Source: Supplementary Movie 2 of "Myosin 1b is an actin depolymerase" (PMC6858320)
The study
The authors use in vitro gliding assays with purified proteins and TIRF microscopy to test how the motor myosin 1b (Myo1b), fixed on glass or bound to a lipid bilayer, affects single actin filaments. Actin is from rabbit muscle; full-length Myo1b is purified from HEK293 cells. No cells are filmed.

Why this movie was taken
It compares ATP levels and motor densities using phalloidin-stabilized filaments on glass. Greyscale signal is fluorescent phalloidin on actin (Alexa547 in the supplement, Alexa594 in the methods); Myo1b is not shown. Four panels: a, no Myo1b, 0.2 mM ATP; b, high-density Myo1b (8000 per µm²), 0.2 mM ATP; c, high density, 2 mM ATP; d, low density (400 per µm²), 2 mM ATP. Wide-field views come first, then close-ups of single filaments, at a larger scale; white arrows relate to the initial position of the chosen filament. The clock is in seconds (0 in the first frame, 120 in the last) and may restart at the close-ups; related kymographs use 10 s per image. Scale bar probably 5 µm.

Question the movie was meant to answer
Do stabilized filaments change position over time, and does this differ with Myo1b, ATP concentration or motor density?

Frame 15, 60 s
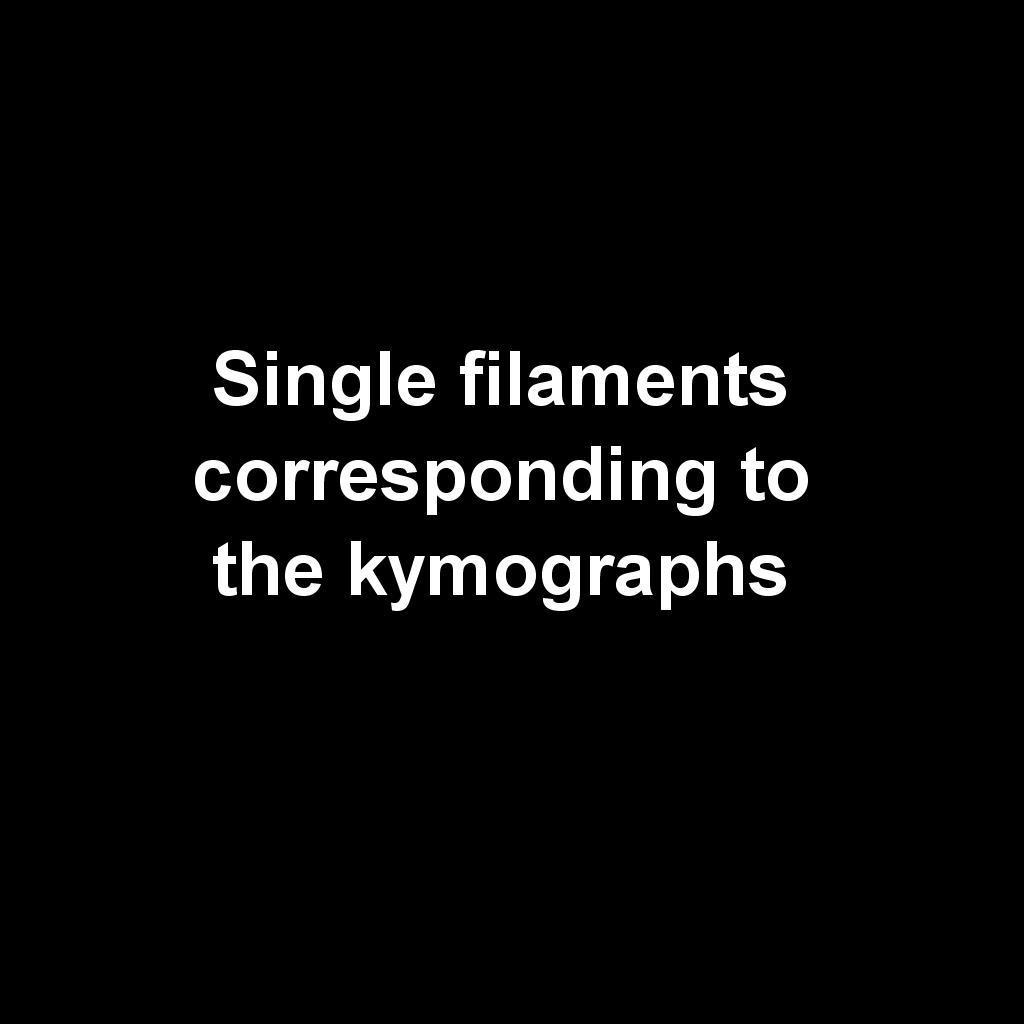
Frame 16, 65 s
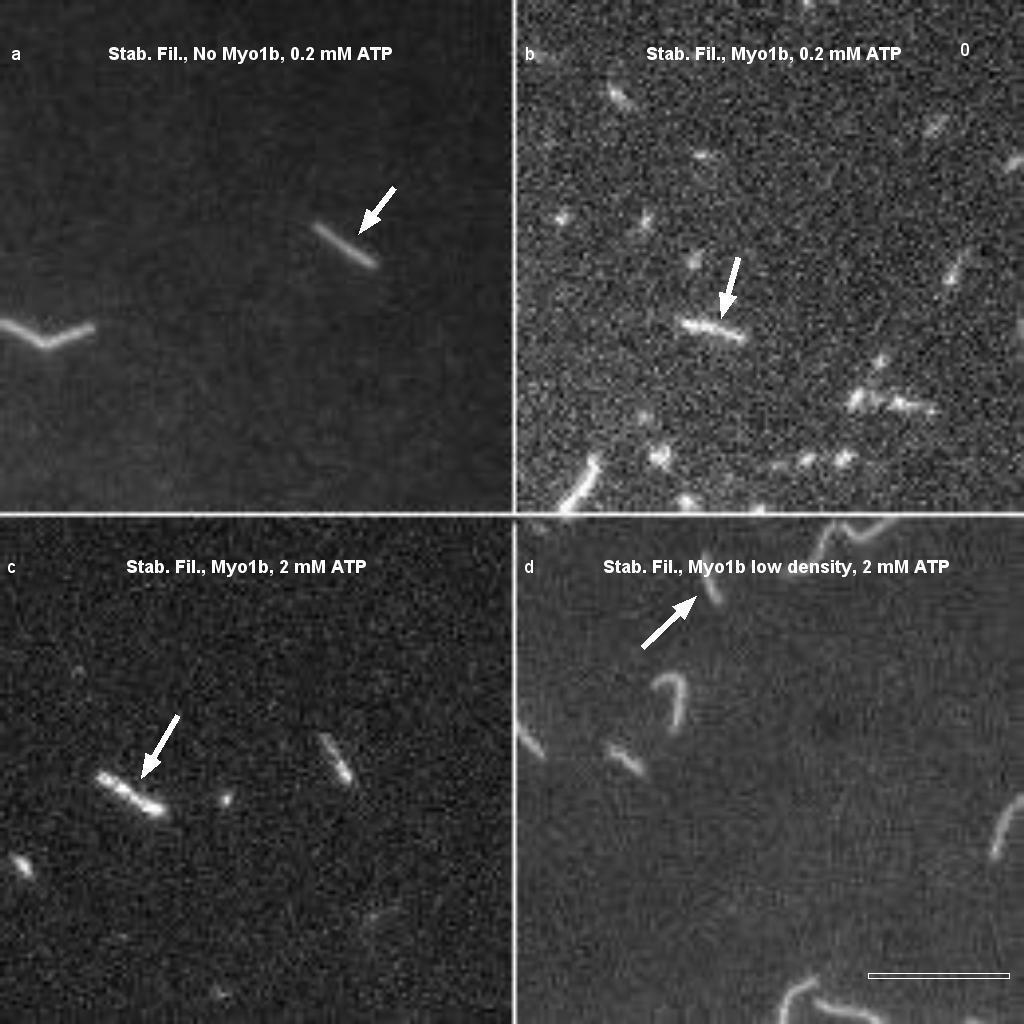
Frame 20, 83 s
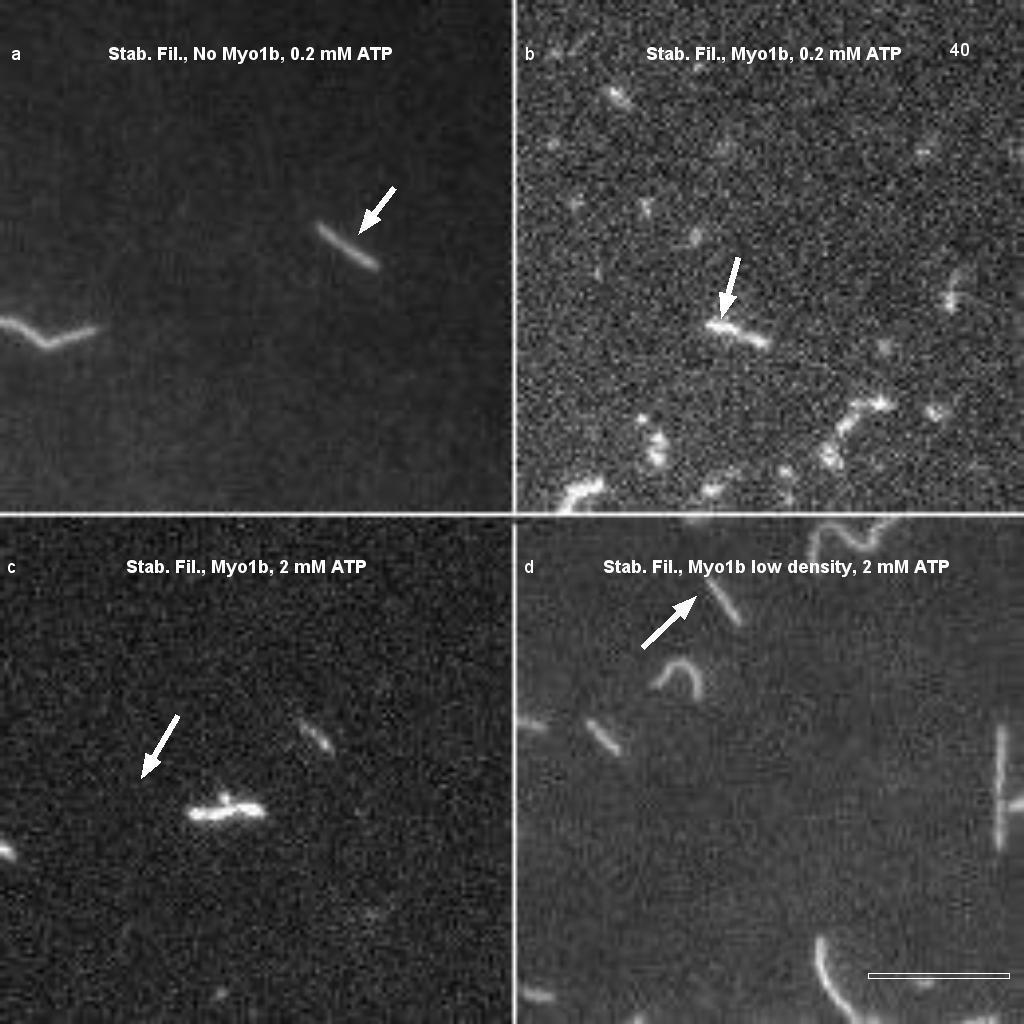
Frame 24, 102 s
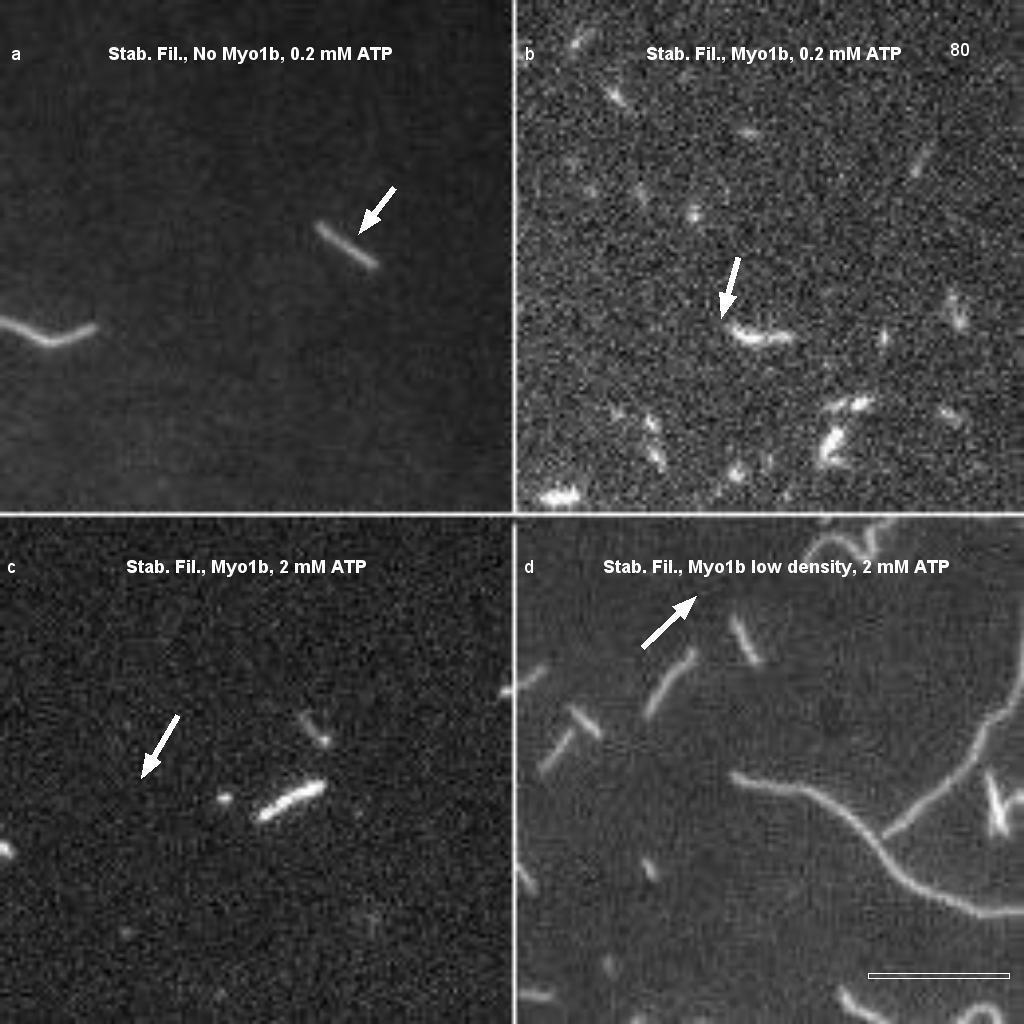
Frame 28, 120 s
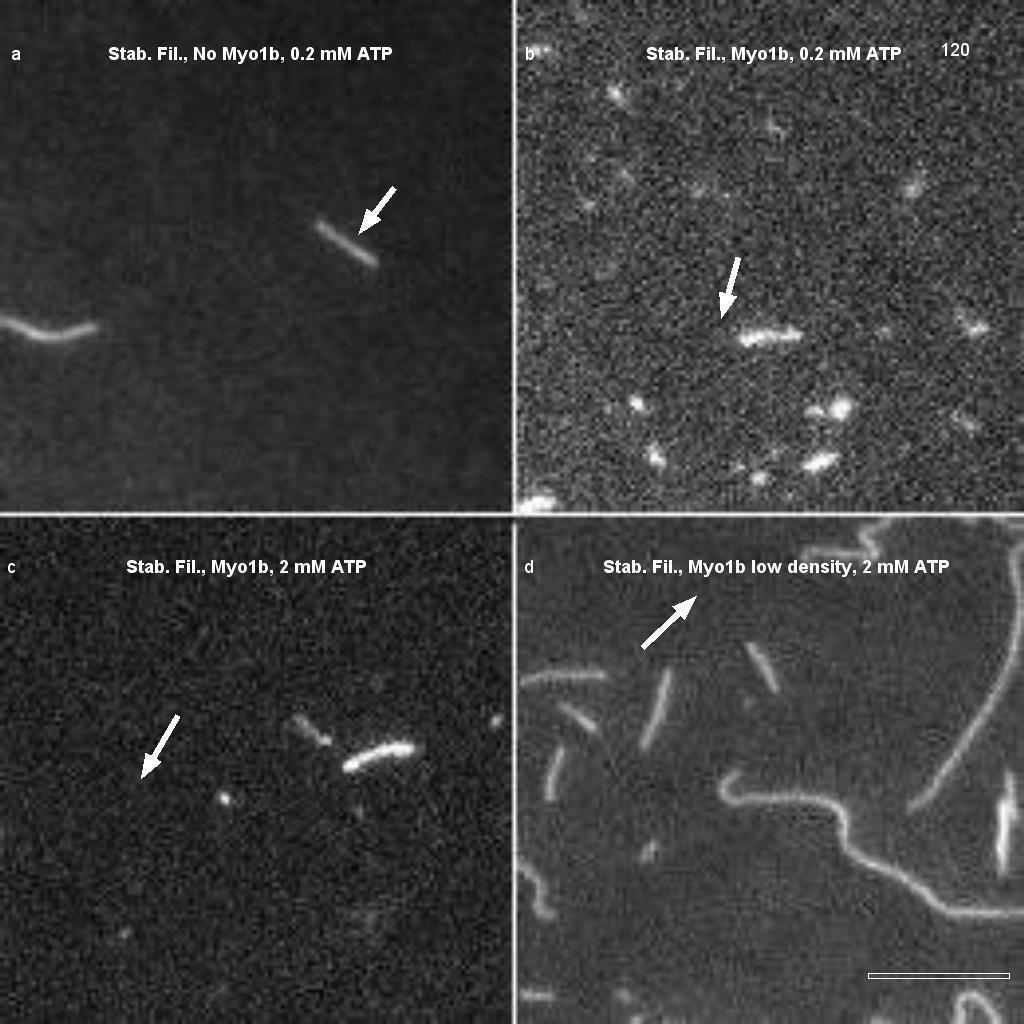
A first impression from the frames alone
A dim curved filament turns into a compact, bright, almost motionless rod on sparse motors. Seen: a dim curved filament becomes a longer vertical line by clock 40 s, takes a hooked or forked shape near 60 s, and from about 70 s is a shorter rod far brighter than nearby filaments. It then stays in place to 120 s. The notes do not mention it. Phalloidin label cannot brighten locally without more actin, closer approach to the glass, or overlap. Inference: the filament may have folded into a hairpin whose arms lie together, or two or more filaments may have zipped into a bundle. Opposed polarity would explain why it stalls, because heads would push the two arms against each other. A bundle landing on the site is the main alternative.

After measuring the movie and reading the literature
Bright actin rod is several overlapping filaments
In one spot on a sparse myosin 1b surface, extra actin came into view beside a pair of filaments and several strands then lay over one another, looking for a while like one bright short rod; the rod holds too much actin to be one filament folded in half.

One bright rod forms in the low-density panel. It is not one filament folded in half. That much is measured, for a single event; how the strands came together is not.

The close-up cuts the object at its right edge. The wide field shows a Y of at least two filaments from the first frame. Total signal is flat for 30 s and then rises in one frame by 49% with two masks, or 26% with a box whose background was set too low. A straight dim line about 4.35 um long is now present. Extra actin therefore entered the lit layer near the glass. It could be a filament settling from solution or the unseen end of an attached filament lying down. Signal rises in this panel by 47% or 67%, depending on the method, against 1-6% in panels a and c but 25-26% in panel b. Some of that rise may be filaments gliding in from the edges.

Over the next 50 s the line shortens to 2.66 um and thickens, while total signal stays within -7% to +13%. At 110 s, when a dim filament has separated, the rod is about 2.5 layers thick and alone holds 1.6 times the signal of the line seen at 40 s. More than one filament is in it. By 120 s it has lengthened to 3.84 um and shows offset strands.

My first claim that the strands slide at the unloaded speed does not survive. Averages of 34.5 nm/s match the paper's 33.3 nm/s, but the windows were picked afterwards. Interval speeds range from 75 to -37 nm/s, with a near pause at 70-80 s. A brief stall, and a fold of the line within the stack, both remain possible. Polarity is unmarked, so antiparallel packing is untested.

A screen that finds this rod also finds bright overlaps in 8 of 9 stabilized panels, including panels without working motors. Brightness by itself says only that filaments overlap. Two other sites in panel d brighten as filaments arrive or cross. No second full sequence was confirmed in five other movies, mostly sampled by eye.

The paper does not report the object in the passages and figures viewed. The nearest opened work is methylcellulose bundling of actin; collision and compaction of actin by other myosins are also known. What is left is an unreported example with no new mechanism shown. It scores low.

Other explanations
(a) One dim filament folded into a hairpin, as first proposed, ~4%. Against: signal gain, more than one filament from the start, rod with 1.5-1.6 times the line's signal.
(b) The line folds within the stack together with another filament, ~20% as a contributor. For: the line shortens with total roughly kept; a hairpin plus one filament also gives about three layers. Not excluded.
(c) Ready-made bright bundle landing, ~2%. Against: the line arrives dim and brightness builds over 40-80 s.
(d) Stalled antiparallel bundle, ~10%. Polarity unmarked. For: both edges nearly still about 70-80 s. Against: it lengthens again later.
(e) Focus, gain or approach to glass of the same visible strands, ~4%. Against: steady neighbouring stalk. It may explain the slow late drift in total.
(f) Breakage of the bent leg at 30-40 s, ~10% as a contributor; it cannot supply the gain.

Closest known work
All opened as passages, not whole.
PMC2443286, nearest: methylcellulose at 0.2% or more bundles 9.5 uM F-actin. Same additive; here filaments are sparse and motors present. Its reference list names Takiguchi 1991, HMM sliding between antiparallel filaments (title only, not opened).
PMC5489493: gliding filaments collide and weakly align on HMM. Same kind of encounter; different motor, high density.
PMC3545444: myosin II myofilaments break and compact actin, about twofold brighter where a fragment is dragged along. Similar look; different motor arrangement.
PMC7522023: Myo1b flattens and removes Arp2/3 branches. Same motor; no Arp2/3 here.
PMC7749307: theory of polar and nematic collisions.
Left as new: one unreported example on sparse Myo1b, with no new mechanism shown.

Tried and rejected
Withdrawn after checking: that the strands slide at full unloaded speed, and that bending can never add signal (an unseen part can enter the TIRF field). A check totals biased by low background. A check line densities too spread to use. A check top edges after 70 s used row masks; a check repeated them unmasked in a narrower strip, but its top edge at 70 s (799-803) depends on threshold. A check returned no output and was replaced by a check. The bright-blob screen is not specific to this process. Two other bright sites in panel d, (976,828) and (875,588), brighten as other filaments arrive or cross: 2 of 2 by eye.

